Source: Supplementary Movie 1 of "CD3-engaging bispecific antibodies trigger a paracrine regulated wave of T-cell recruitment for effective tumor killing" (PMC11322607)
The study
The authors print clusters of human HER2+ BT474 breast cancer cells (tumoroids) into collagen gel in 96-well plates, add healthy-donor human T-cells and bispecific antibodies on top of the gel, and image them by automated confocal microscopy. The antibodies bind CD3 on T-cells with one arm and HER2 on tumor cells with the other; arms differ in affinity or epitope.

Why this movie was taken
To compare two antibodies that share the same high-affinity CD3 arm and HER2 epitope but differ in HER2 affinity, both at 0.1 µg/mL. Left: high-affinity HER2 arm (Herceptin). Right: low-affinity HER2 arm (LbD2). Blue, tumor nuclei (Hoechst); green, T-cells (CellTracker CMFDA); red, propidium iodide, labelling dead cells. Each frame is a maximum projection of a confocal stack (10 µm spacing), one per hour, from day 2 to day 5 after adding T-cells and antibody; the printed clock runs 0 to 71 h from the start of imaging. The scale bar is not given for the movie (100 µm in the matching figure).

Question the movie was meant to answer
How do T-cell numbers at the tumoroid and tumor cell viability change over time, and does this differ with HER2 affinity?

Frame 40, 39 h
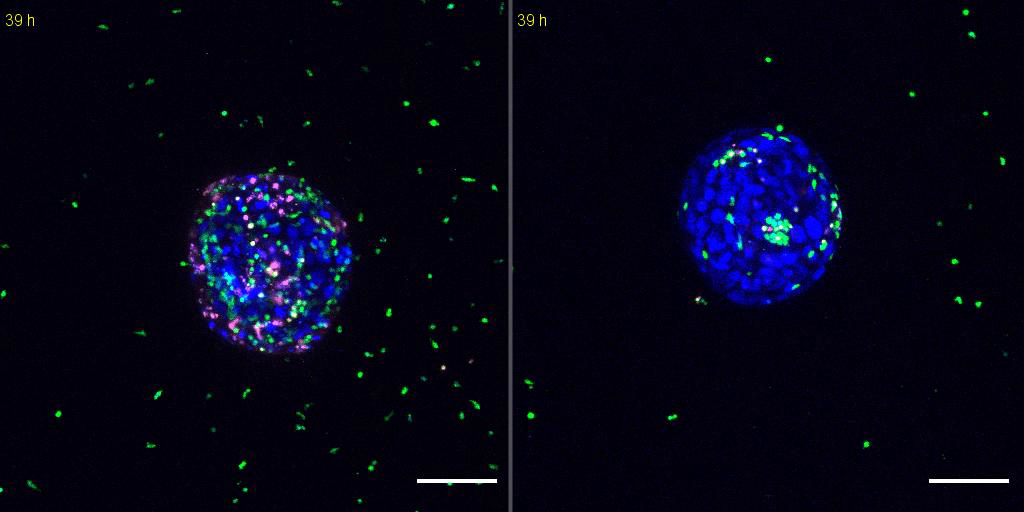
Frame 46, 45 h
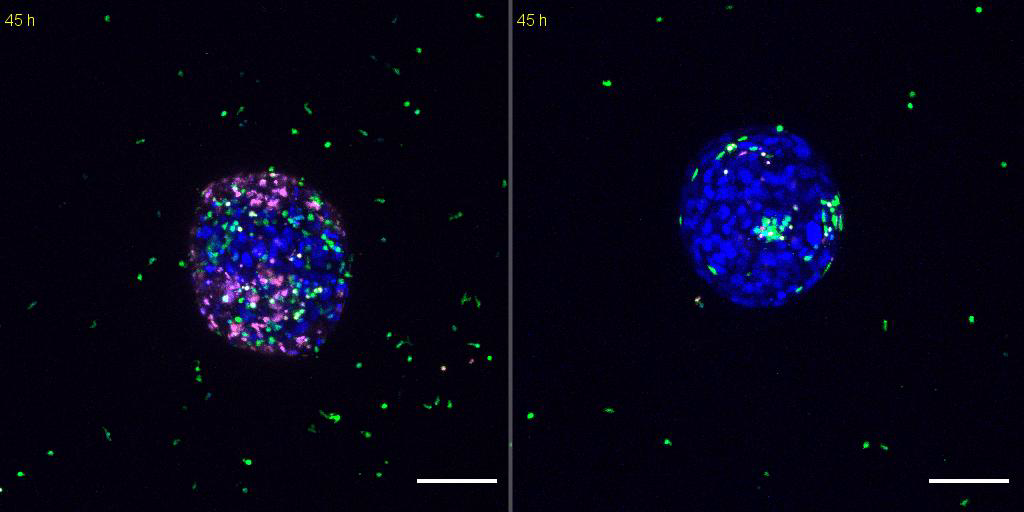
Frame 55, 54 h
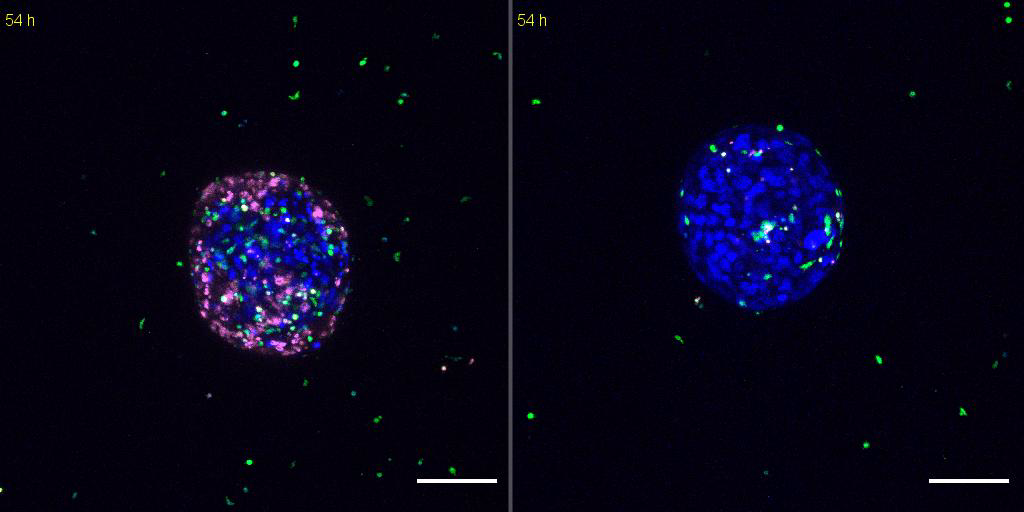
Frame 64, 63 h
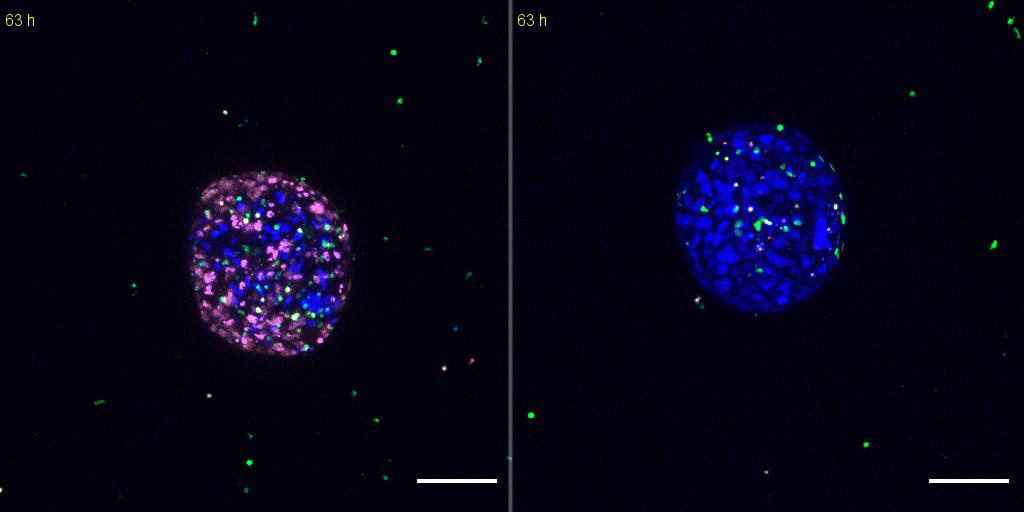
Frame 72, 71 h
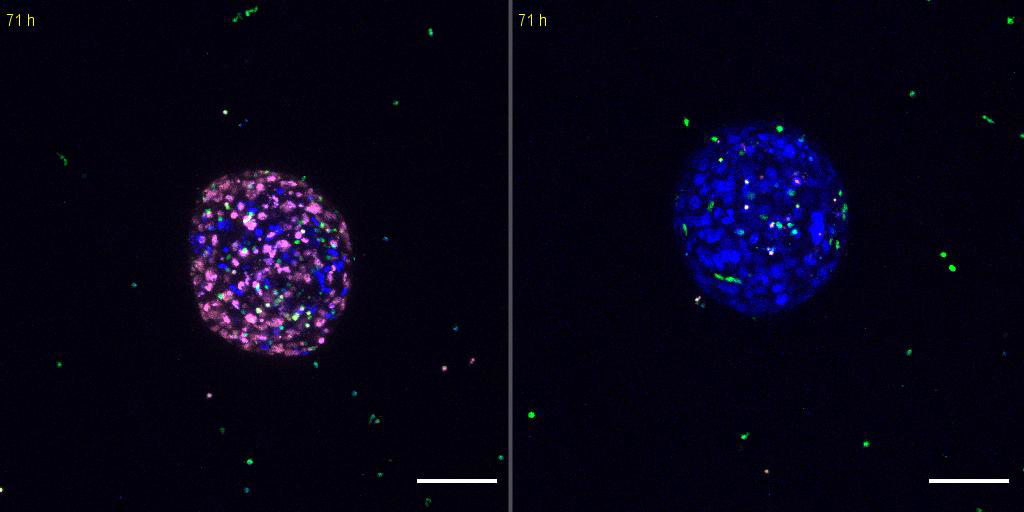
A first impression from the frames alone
The dead 'shell' projects as a ring, which suggests a dead equatorial belt with a spared pole or poles. Seen: at about 45-54 h propidium iodide-positive cells line the rim while the middle stays mostly unstained. Geometry: in a maximum projection, a complete dead shell around a sphere would also put stained cells over the middle. Inference: the polar caps may be spared, even though T-cells were added from above and early T-cells lay over the centre. The shell wording in the notes may therefore be wrong. Possible causes are a T-cell route along the sides, a flattened tumoroid, or caps lying outside the imaged depth.

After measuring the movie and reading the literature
Dead rim is real; spared poles untestable
Dead tumor cells become most common at the edge of one treated tumor ball for about 14 hours, but some dead cells lie over its middle in every frame, so the flattened images fit a patchy dead shell and cannot show whether a pole was spared.

What cannot be tested comes first: the movie is a projection, so no dead cell can be assigned a depth, and neither pole can be located. The results concern one tumoroid, with one other for comparison.

The first reader saw a dead rim around an unstained middle and inferred a dead belt with spared poles. The rim is real but shorter and less complete. The middle is less stained than the rim in 15 of the 19 frames from 45 to 63 h, lowest 0.50 at 56 h, but not in the first four. Every one of the 19 frames has 10-18 dead-cell peaks over the middle. These began early: propidium iodide appeared there within hours, beside the first T-cells. The clear region is an off-centre upper patch (5-6% stained against 22-24% below).

Geometry explains much of the ring. Looking through a complete dead shell, the line of sight grazes it at the edge, so the middle should be about half as stained (0.47-0.56). At 51-60 h, the central share of dead cells and the size of gaps fall within the shell's range. A belt up to 45 degrees latitude would leave the middle empty, so it cannot be the whole pattern unless every central dead cell is old or deep.

Several measurements go against a simple shell. Before 46 h the middle holds too many dead cells for it. At 45-48 h one gap is larger than expected. From 47-50 h to 58-61 h nearly all net gain is at the rim (39 to 57 peaks), while inner counts stay near 34-35. Counting only persistent new peaks, 2 of 21 were central and 9 intermediate, which does not differ from a shell. But events are few, only one central peak was free of T-cell colour, and a stricter search left one event. Late death at one pole remains possible.

Movie 2 offers a partial repeat: with T-cells arriving from one side, the rim died first and the middle was nearly clear at 31 h (0.02 against 0.19), then filled. That ring is lopsided towards the T-cells, which suggests, without proving, that death follows contact. Neither non-killing panel has a dead rim.

The paper scores every plane but plots pooled totals; Fig. 5A shows the rim without comment. T-cells at the surface before the inside is known from melanoma spheroids (PMC9217106), and spheroids hide their far side by attenuation (PMC4909318). The finding is an ordinary surface-weighted attack whose ring shape owes much to projection. The original stacks would settle the poles.

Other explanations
1. Belt with both poles spared, as the whole pattern (about 5%). AGAINST: belts up to 45 degrees latitude put 0% of cells at r<0.4; 10-18 peaks are there in 19 of 19 frames. Among new peaks at 47-60 h, 11 of 21 are at r<0.7, where a 30-degree belt predicts 3% and a 45-degree belt 18%. FOR: a belt to 60 degrees puts 33% at r<0.7, and only 1 non-green new peak was central, so small spared caps for new deaths are not excluded.
2. One pole killed late, the other poorly visible (about 25%). FOR: net gain almost all at the rim, then the middle fills; clear middle in Movie 2 at 31 h; T-cells added from above, tumoroid printed 150 um above the well bottom, and an inverted stand (established knowledge) sees the bottom pole best. Mid-plane Hoechst is weaker centrally, 60-67 vs 97-104 in Movie 3A, fitting attenuation or low nuclear density. AGAINST: the clear patch is off-centre; the simulated ratio of 0.32-0.33 is below the observed 0.50, though old central PI could fill the gap.
3. Missing caps or a disc-shaped tumoroid (about 3%). Methods say stacks span the whole z-axis; height is not given.
4. Drift, display or threshold artefact (about 2%). Outline stable; threshold-independent.

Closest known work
Nearest: PMC11322607 (source, opened): same movie; border contact then invasion in a mid-section; dead rim visible, not measured.
PMC9217106 (opened by search terms): immune cells on the melanoma spheroid surface at day 1, inside by day 3. Same outside-in order; no rim-versus-middle death map in passages read.
PMC4909318 (opened by search terms): light attenuation prevents complete confocal images of spheroids over 100 um; far side gives no signal. Explains the limit on poles.
PMC11967296 (opened by search terms): same group's tumoroid approach, maximum projections; no pole analysis in passages read.
PMC8771540 (opened by search terms): live confocal of T-cell-engager killing; caspase volumes, no rim analysis in passages read.
PMC12839577: listing only.
Left as new: only the timing of the rim excess in one tumoroid, with a partial, lopsided repeat in a second.

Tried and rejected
- Low centre/rim ratio as proof of a belt: rejected, a full shell gives about 0.5.
- Central PI as dead T-cells only: rejected in part; 11% green-free at 54 h.
- Net gain as proof of a belt: not accepted; central PI is also lost (loss 0.13-0.14 at r<0.2 in two windows).
- New-peak tracking to remove turnover: run; too few events (21 at 4 pixels, 1 at 7 pixels) to separate a shell from a wide belt.
- My first statement that Movie 2 had no clear-middle phase: withdrawn; it has one, lopsided.
- Distance-transform profiles replaced by ellipse radius.

